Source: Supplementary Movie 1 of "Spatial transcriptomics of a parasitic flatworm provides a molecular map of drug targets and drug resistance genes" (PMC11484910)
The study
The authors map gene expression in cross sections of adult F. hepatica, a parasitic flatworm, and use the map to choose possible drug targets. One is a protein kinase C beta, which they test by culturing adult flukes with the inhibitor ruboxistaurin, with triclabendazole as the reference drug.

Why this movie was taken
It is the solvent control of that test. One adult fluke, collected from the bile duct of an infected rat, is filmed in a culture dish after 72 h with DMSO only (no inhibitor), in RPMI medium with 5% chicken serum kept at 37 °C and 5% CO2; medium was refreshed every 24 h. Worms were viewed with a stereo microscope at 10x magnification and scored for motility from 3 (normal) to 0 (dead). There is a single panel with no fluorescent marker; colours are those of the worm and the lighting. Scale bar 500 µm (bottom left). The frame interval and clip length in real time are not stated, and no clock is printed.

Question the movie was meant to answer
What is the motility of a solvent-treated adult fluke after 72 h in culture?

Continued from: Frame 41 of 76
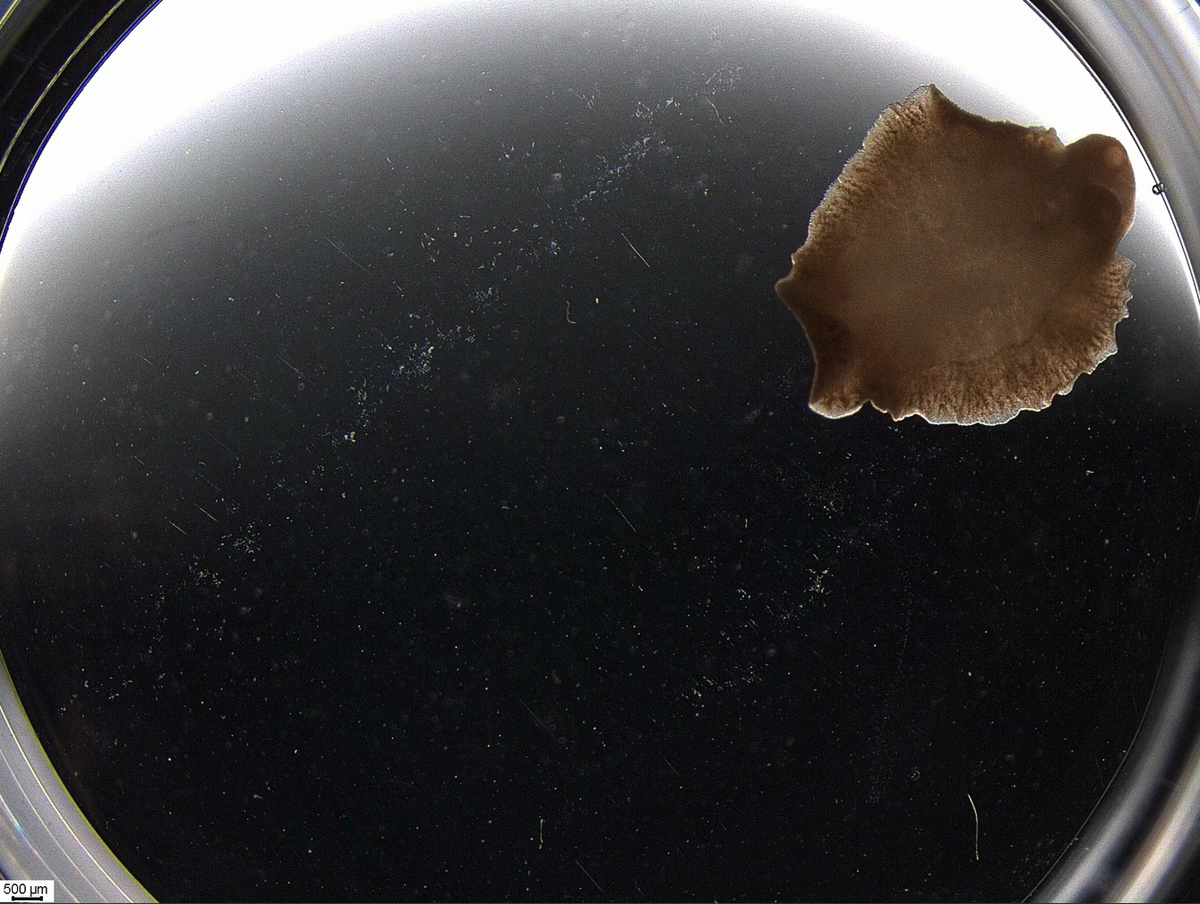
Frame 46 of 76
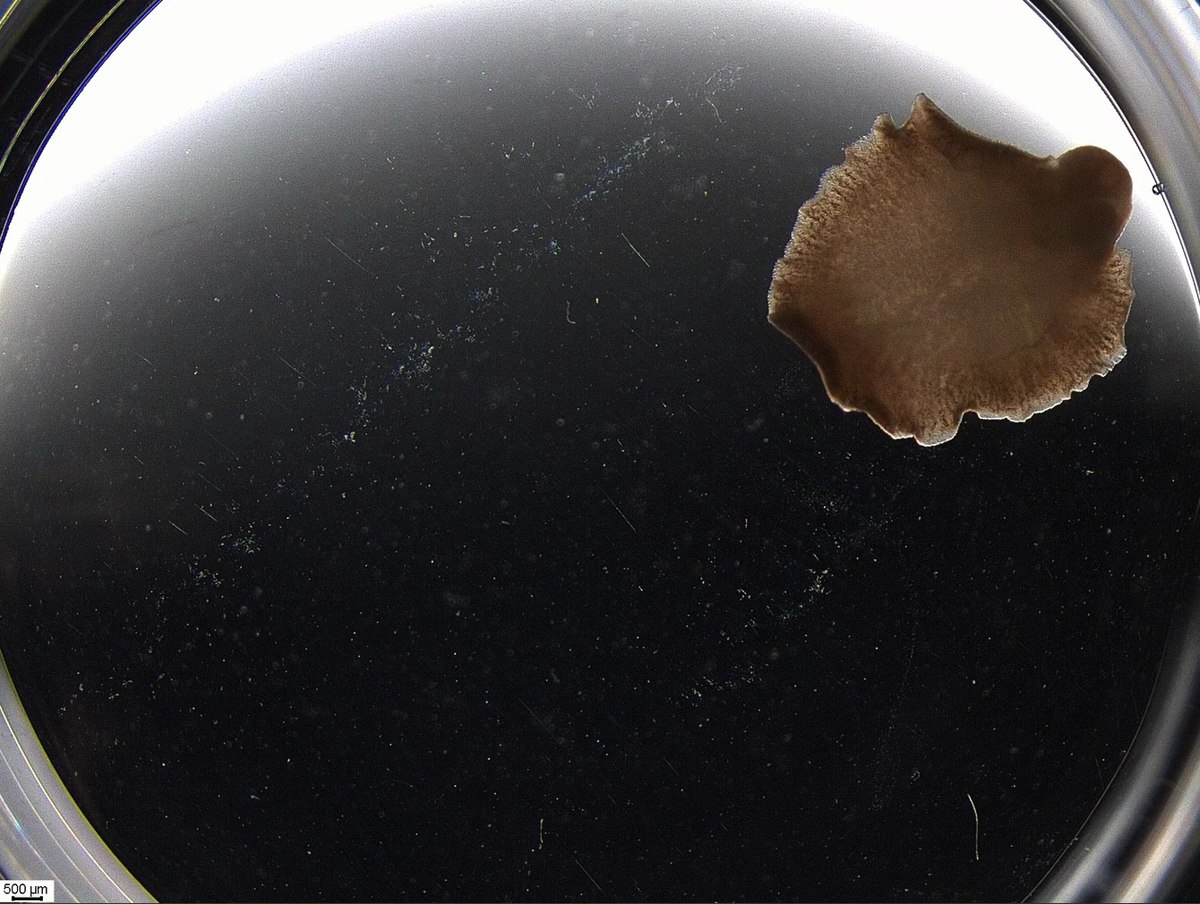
The fluke pulls its head into a blunt knob while its angular rear spreads into a rounder outline. The oral sucker's pale ring fades and the ventral sucker's rim blurs into the dark forebody. Longitudinal contraction has probably shortened and thickened the cone, though tilting of the suckers out of view could add to this. The head still stays beside the wall.

The anterior fold lengthens as the last ruffled edge beside the cone curls under or over, leaving a smooth, concave flank. At its far end a small lobe separates from the tip.

At the rear, the corner where the tail withdrew flattens, and the folded edge slants and narrows to a thinner rim. Next to it the margin pushes outward by roughly 0.4 mm and a notch then appears, so muscle is probably relaxing in one stretch while a neighbouring stretch gathers.

These changes build up over three successive steps of similar size, so the worm shows no rest here. Head and both margins still reshape independently, as expected of a motile control.

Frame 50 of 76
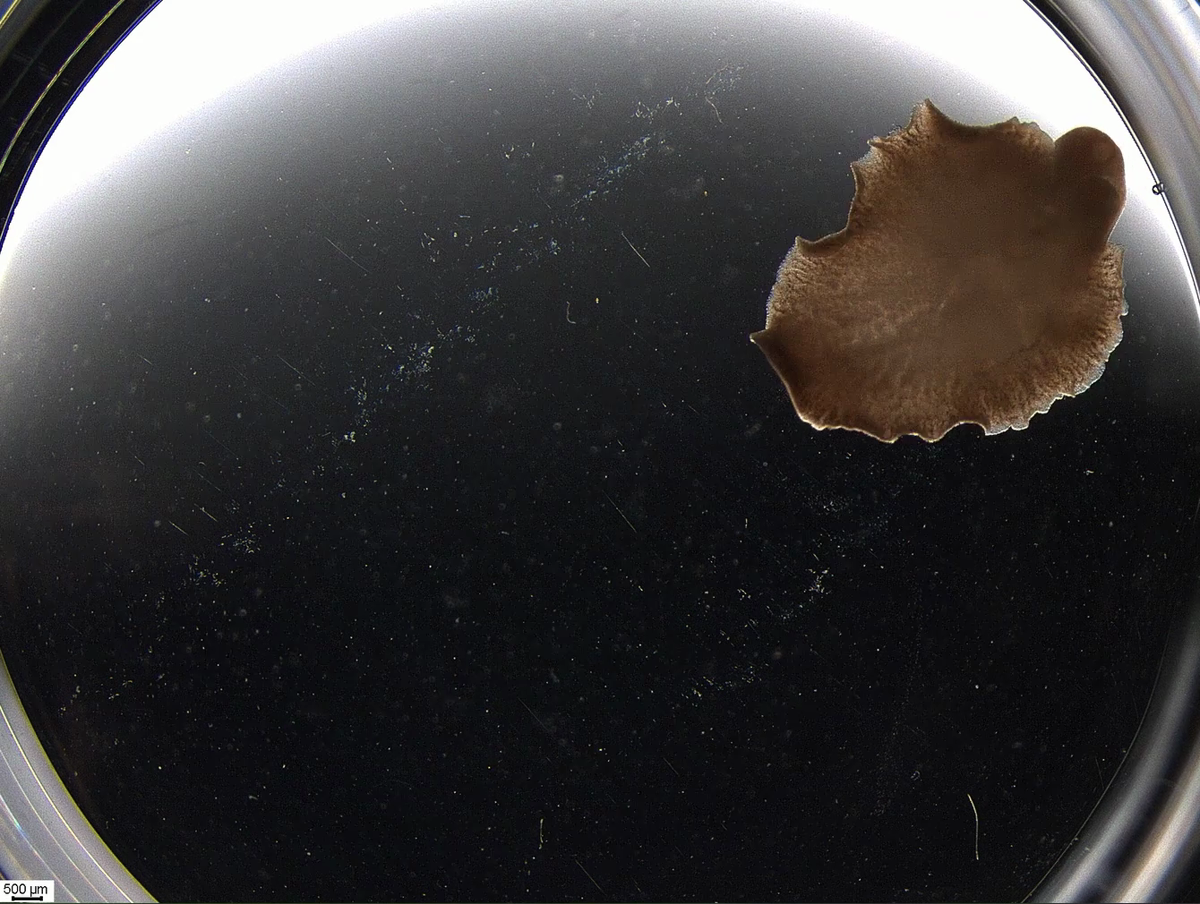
The fluke reverses its head retraction, lengthening the blunt knob into a narrower cone while a new contraction gathers its opposite margin. The cone tip advances by roughly 0.3 mm alongside the wall, and curved sucker rims faintly reappear. This is what circular muscle squeezing the cone as longitudinal muscle relaxes would produce; a change in head tilt may also help expose the rims. Their return shows that the earlier blunt shape was temporary.

The anterior fold begins to open next to the cone, where ruffled edge re-emerges, although the stretch farther back stays curled. On the opposite margin a bay forms and deepens, its edge turning dark and smooth as it curls, while the neighbouring rear corner is drawn outward into a point. Local shortening probably pulls the bay inward. The lobe at the rear flattens and its notch becomes shallower, leaving a more evenly scalloped border.

The head extends while part of the margin contracts, again showing regional muscle control rather than a whole-body squeeze, as expected of a motile control.

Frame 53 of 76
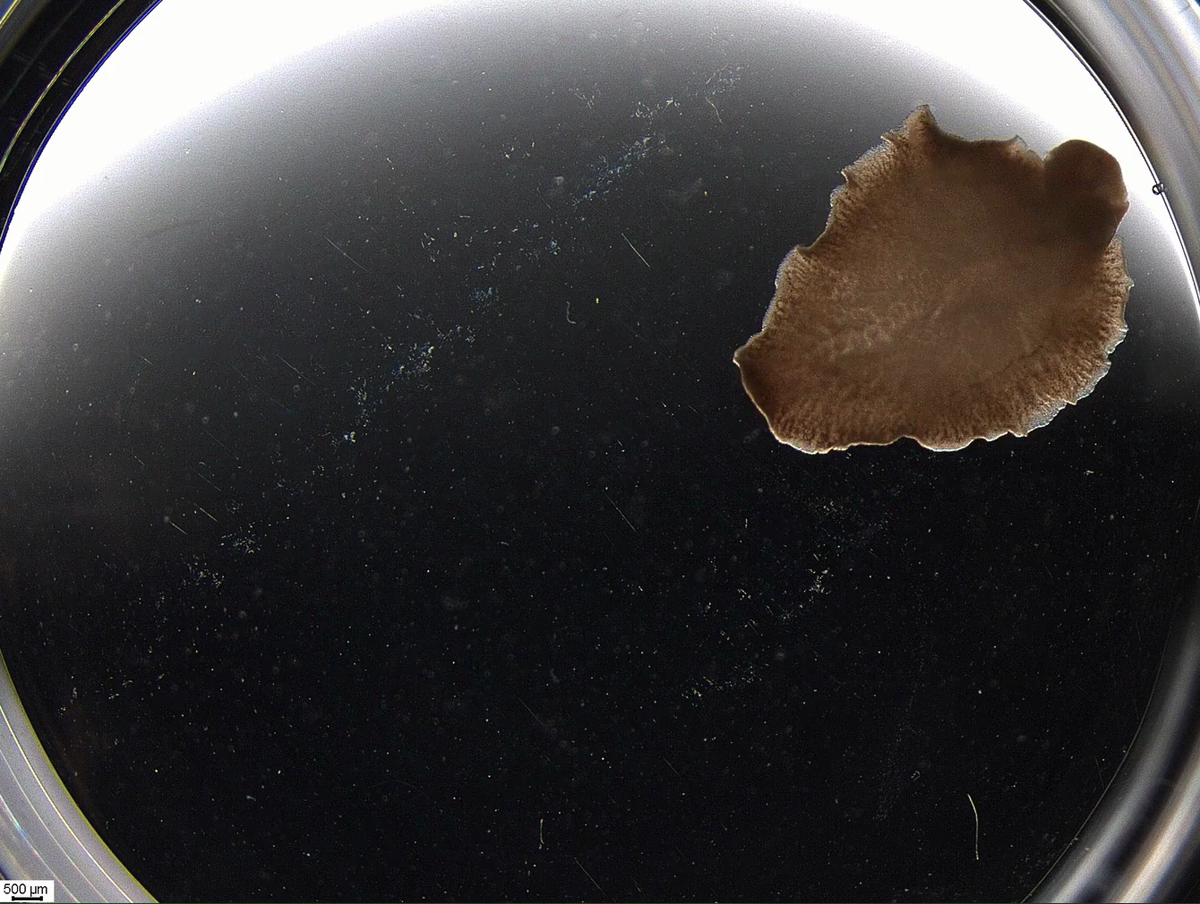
The fluke relaxes the contraction that had gathered its margin and stretches its rear backward while the head shortens again. The bay opens step by step: its dark, curled edge unrolls into ruffled border, leaving only a small notch. Shortened muscle there is probably relaxing, or opposing fibres are pulling the edge flat.

The pointed rear corner moves outward by roughly 0.5 mm, and the border beside it first smooths and then bulges slightly, so the body becomes longer from head to tail. Circular or transverse squeezing would do this. Pale internal strands show more clearly in mid-body, consistent with thinning tissue. The rear corner stays dark, so it is probably still partly curled.

The cone meanwhile retracts by roughly 0.2 mm and broadens, as longitudinal contraction would produce. A small notch on its wall-facing side may be a sucker rim turned into profile or a crease.

Opposite changes at the two ends, with little net travel, again fit preserved motility in DMSO.

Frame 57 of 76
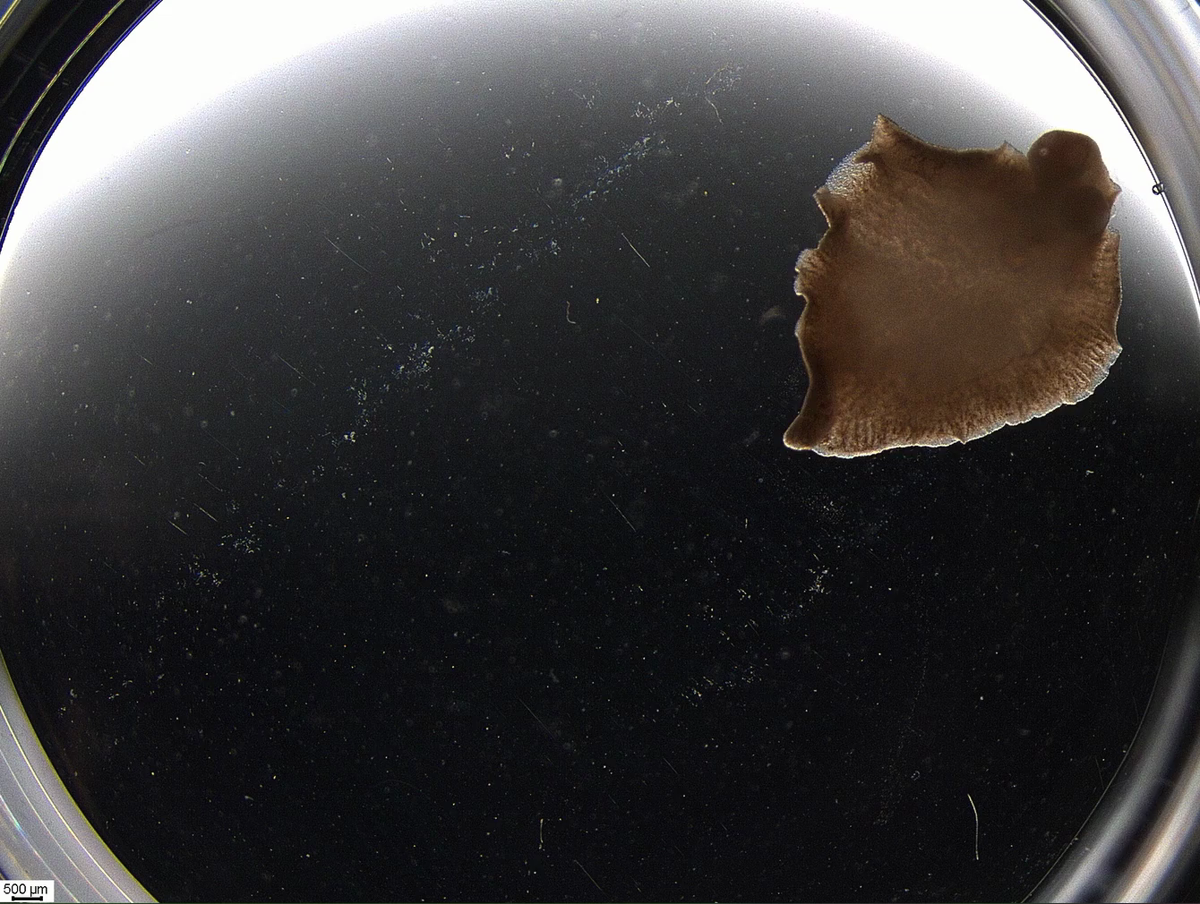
The fluke undoes its rearward stretch, pulling in the rear corner and curling its border. The corner withdraws by roughly 1 mm, first a little, then mostly in one later step, and its border becomes concave with a longer, darker curled rim ending in a drawn-out point. Uneven shortening of the two faces probably rolls the edge while longitudinal muscle pulls the corner in. The body widens by only about 0.3 mm and its projected area falls by about a tenth, so much of the withdrawn tissue is probably curled under or thickened rather than displaced sideways. Mid-body strands blur and darken, consistent with thickening.

The far tip moves away from the head's wall side by roughly 0.7 mm, partly because the forebody shifts the same way. Beside that tip, the margin flattens into a pale fringe, probably thin relaxed or stretched tissue, while a deep notch gathers next to it.

The cone shifts away from the wall by roughly 0.2 mm. A pale ring, perhaps the oral sucker opening, and the ventral sucker's dark disc reappear, so the head has probably tilted. The wall-facing notch is now a pointed projection, which may be a sucker rim or a tegument fold.

A third large rear reversal supports sustained motility in DMSO.

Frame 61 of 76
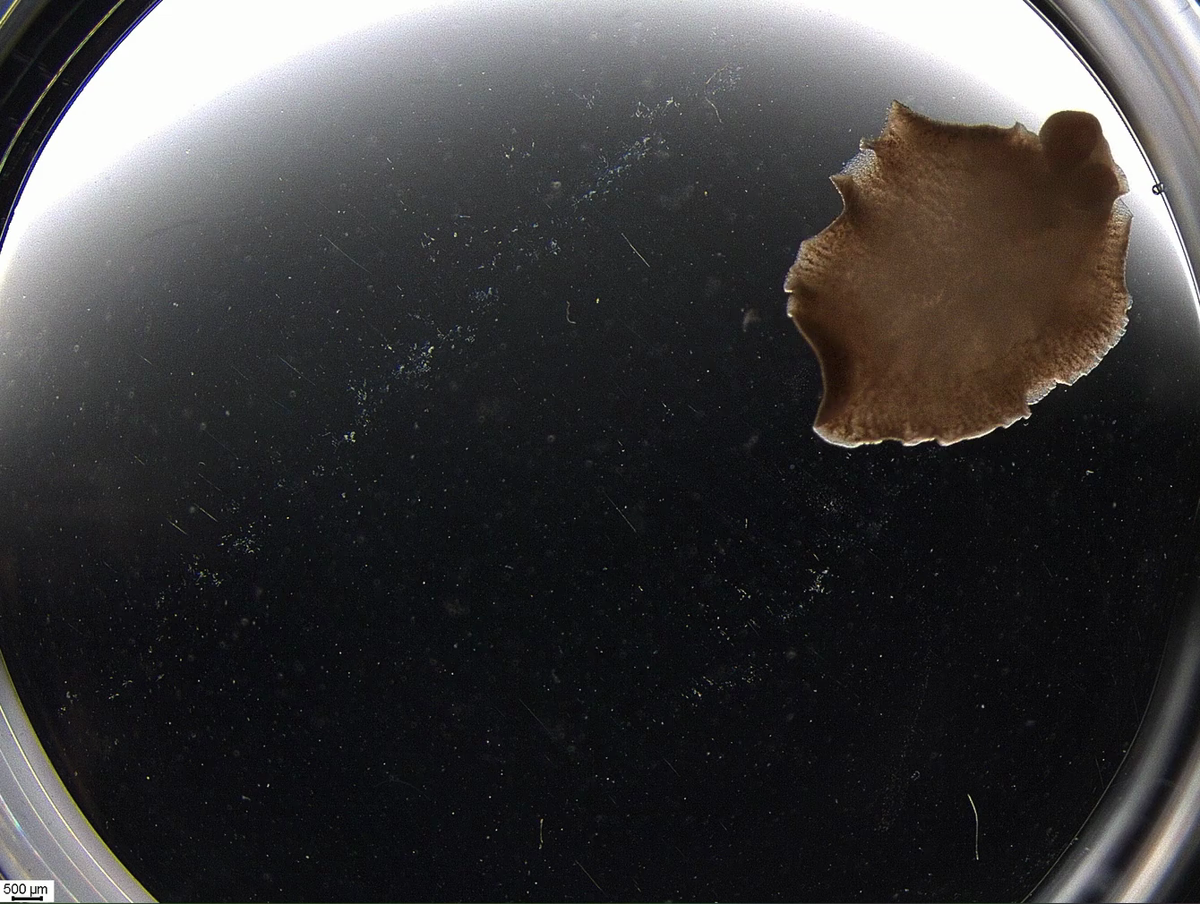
The fluke begins to move forward as a whole while its rear corner draws in. After a first small change, the forebody and far tip both advance toward the wall side by roughly 0.35 mm, and the middle of the body follows by roughly 0.3 mm. The pointed rear corner pulls in by roughly 0.5 mm, mostly in one step, and blunts. Because the front advances too, the worm shortens only slightly, by about 0.2 mm, and does not become measurably rounder. The curled rear rim becomes a broader, more concave dark fold, as expected if one face contracts more than the other. Muscle probably pulls the rear after the front, but where the worm grips cannot be seen.

Elsewhere, the notch beside the pale fringe opens into a wider bay with a dark, curled edge, while the fringe shrinks, probably as its thin tissue is gathered. On the opposite side a new step-like notch appears late between the rear border and the flank, with the border's pale rim partly lost, so contraction or curling has started there too.

The cone narrows slightly and its pale ring disappears, probably through tilting.

Several margins again change together, consistent with good motility in DMSO.

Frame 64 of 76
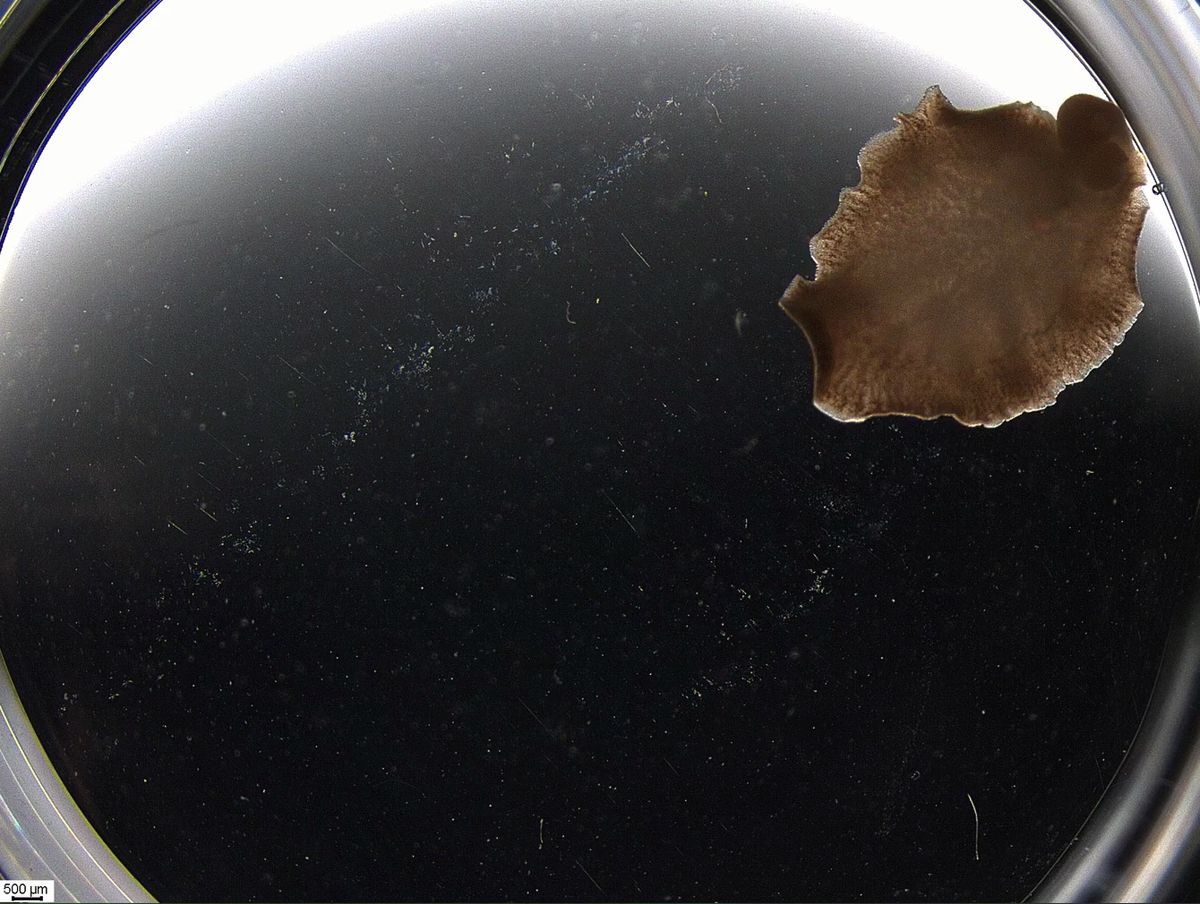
The fluke now shifts most of its body toward the dish wall, while one rear corner lags and is drawn into a hook. After an apparently repeated frame, the head, ventral sucker and rear border all move forward by roughly 0.3–0.4 mm in two steps, so this is a small displacement of the body and not only a change of shape. Muscle probably pulls or pushes the tissue forward against the dish, but the movie cannot show where it grips.

Along the far margin, the curled bay largely unrolls into pale, ruffled border, and the tip beside it swings toward the head by roughly 0.7 mm. A sharp new notch then cuts in next to the hooked corner, where the dark fold persists, suggesting that muscle relaxes in one stretch and shortens in the next. The step-like notch on the opposite side smooths out, so that contraction was brief.

The ventral sucker shows as a clearer disc, probably because the forebody tilted. Combining reshaping with slight travel further supports good motility in DMSO.

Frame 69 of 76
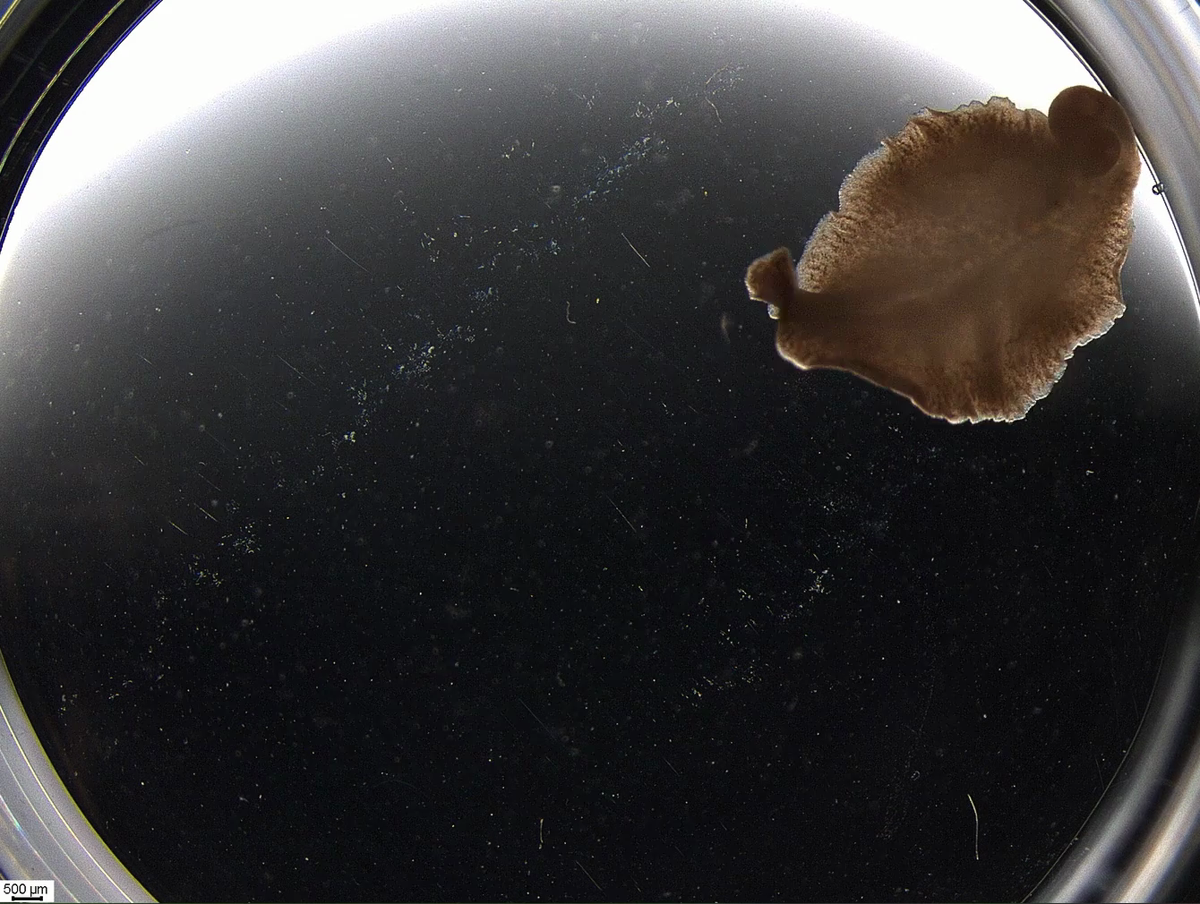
The fluke squeezes itself narrower and draws its rear backward, so the leaf-like outline returns. The large rear corner first moves inward, then swings toward the hooked corner by roughly 1 mm in total, turning the rear border into a long slope that converges on a tail. The wall-side flank draws in by roughly 0.3 mm, and oblique strands sharpen along the mid-body. Circular or diagonal muscle probably squeezes the soft tissue lengthwise, putting it under tension along that line.

The hook first narrows to a spur, then becomes a dark lobe on a thin neck. A scrap of pale, scalloped edge beside the neck suggests that the tip is twisted or folded rather than simply constricted.

Behind the head, the smooth curled flank opens early into ruffled border, and the pointed tip there flattens. The suckers shift slightly together beside the wall.

Re-forming a tail after its full withdrawal shows that elongation and shortening can repeat, strengthening the case for good motility in DMSO.

